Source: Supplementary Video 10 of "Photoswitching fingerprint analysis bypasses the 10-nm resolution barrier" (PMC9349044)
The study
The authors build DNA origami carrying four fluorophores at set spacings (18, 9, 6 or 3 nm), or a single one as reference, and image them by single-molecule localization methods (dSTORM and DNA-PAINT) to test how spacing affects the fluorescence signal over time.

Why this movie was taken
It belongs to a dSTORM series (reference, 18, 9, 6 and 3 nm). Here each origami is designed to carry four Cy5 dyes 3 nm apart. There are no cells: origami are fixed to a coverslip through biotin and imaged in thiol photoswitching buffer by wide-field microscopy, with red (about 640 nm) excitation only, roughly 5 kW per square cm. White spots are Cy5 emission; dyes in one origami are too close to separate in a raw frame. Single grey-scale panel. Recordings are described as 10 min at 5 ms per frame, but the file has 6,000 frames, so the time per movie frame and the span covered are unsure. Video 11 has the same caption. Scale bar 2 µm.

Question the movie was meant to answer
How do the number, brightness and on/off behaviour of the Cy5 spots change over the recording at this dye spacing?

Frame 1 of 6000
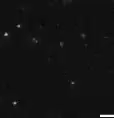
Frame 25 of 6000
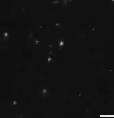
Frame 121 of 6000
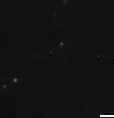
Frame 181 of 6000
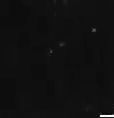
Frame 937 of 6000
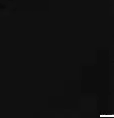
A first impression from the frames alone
Emission is crowded into the opening, followed by a long sparse tail rather than one smooth decay. Seen: several origami are lit at frames 1 and 25, fewer at 121 to 181, and only isolated bursts later. The earlier sampling gave about four clear spots per frame up to frame 191, then 0.1 to 0.4, with about half of all detections in the first 200 frames. Companion movies showed less crowding at wider spacing. Known: a dark state filling after laser-on gives a fast fall for any Cy5, so the fall alone is not special. Inference: at 3 nm an emitting dye may feed energy to thiol-bound neighbours and switch them back on, sustaining and then spending emission early. Bleaching and an unknown delay before frame 1 remain open.

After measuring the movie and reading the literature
Closely spaced dyes spend their light early
When four dyes sit 3 nm apart, about half of all the light spots counted in a recording fall in its first 3%, in both movies of this kind, and the source paper already plots and explains this.

The observation is real but depends on catching the opening. In the main 3 nm movie 73 of 157 detections fall by frame 191, fourteen times a constant rate, and a fast phase plus a tail fits far better than one decay. Planted spots, spot width, drift and brightness-scaled thresholds give no sign of an artefact. It is not a property of every origami: 8 of 17 well-sampled sites have most of their detections early.

The second 3 nm movie repeats it, with 45 of 87 detections early and 5 of 9 sites. It is weak at 6 nm (9 of 90 sites) and essentially absent at 9 nm (0 of 167), 18 nm (1 of 93) and in the single-dye reference (0 of 11). Four dyes at 9 or 18 nm do not produce it, so dye number alone is not enough.

The main weakness came out of my own test. Starting the main movie 200 frames later leaves 0.048 in the next 200, like a control, and the start delay of each movie is unknown. Video 11 keeps 0.19 after the same cut. The movies therefore cannot exclude unequal delays by themselves. The paper's confocal traces help, since origami were scanned at very low power before being parked: the dense opening appears at 3 nm and not in three traces each of reference, 18 nm and 9 nm.

The first reader's mechanism, reactivation of thiol-bound neighbours at the cost of bleaching, is untested in these movies. It is the source paper's stated explanation, with lifetime, coincidence and power data behind energy transfer in general. Against giving it the whole effect, 3 nm origami in trolox, without the thiol off-state, show a similar opening in three of three traces; the 6 nm traces show no long dense opening; and with oxygen scavenger the stated colours put 6 nm above 3 nm. A 2026 simulation concludes that transfer to the off-state is required for the distance-dependent curves. I hold energy transfer as main cause at 0.85 and off-state reactivation as its dominant step at 0.6, hence "partly supported".

The time course is plotted for these very videos in Fig. 1g, with 80% times in Fig. 1h and Extended Data Fig. 3, and flickering then bleaching is described in the text. Sites silent early supply 39 of 84 late detections, suggesting mixed labelling adds to the tail, but sparse sampling leaves that open. This is the paper's headline result, so it scores low.

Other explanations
1. Ordinary dark-state filling seen because start delays differed between movies. For: dropping 200 frames abolishes the effect in the main movie, and delays are not recorded. Against: it repeats in 2 of 2 3 nm movies; Video 11 still has 0.19 after the same drop; confocal traces, not subject to this delay to the same degree, agree. About 0.07, with unequal power or buffer age included about 0.10.

2. Bleaching alone without dye interaction. For: little emission returns. Against: 9 and 18 nm curves are nearly linear at the same nominal power. About 0.03.

3. Detection, compression, drift, focus or display scaling. Against: planted spots, width, drift, brightness-scaled thresholds. Video 11 has 83 identical sampled pairs, but none holds a spot and the fraction is unchanged without them. About 0.02.

4. Mixed population making two phases: fully labelled origami burn early, others make the tail. For: 39 of 84 late detections come from sites not seen lit early; only 8 of 17 sites are early-majority; the paper concedes incomplete labelling. Against as the sole cause: 45 of 84 come from early-lit sites; single traces show both phases. Compatible with the leading explanation and probably contributes.

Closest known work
PMC9349044 (source; most of Results, Methods passages and figures opened): same movies, effect and mechanism, pooled n = 3-5 with independent lifetime and power tests. Differs only in showing cumulative curves where I also compared one- and two-phase fits.

PMC13197066 (2026, passages opened): simulates the early steep rise for 2-4 Cy5 dyes by distance, fits it analytically, mimics loss of the very beginning, and concludes energy transfer to the off-state is required for the distance-dependent curves, with transfer to the radical anion needed for the lifetimes. Simulation, not new movies.

PMC9884076 (seen in search only): thiol and intensity dependence of cyanine switching; not opened.

Left as new: nothing of substance.

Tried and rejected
Video 11 seemed not to repeat (0.08) until scale-bar ends counted as spots were masked. Rejected: loss of detection, drift, focus, one dominant site, threshold or display scaling, repeated frames in Video 11, small number of sites. Not rejected: sensitivity to start time. A decaying rather than constant tail is not supported: AIC 435.7 against 439.5 in the main movie, 283.6 against 281.4 in Video 11.

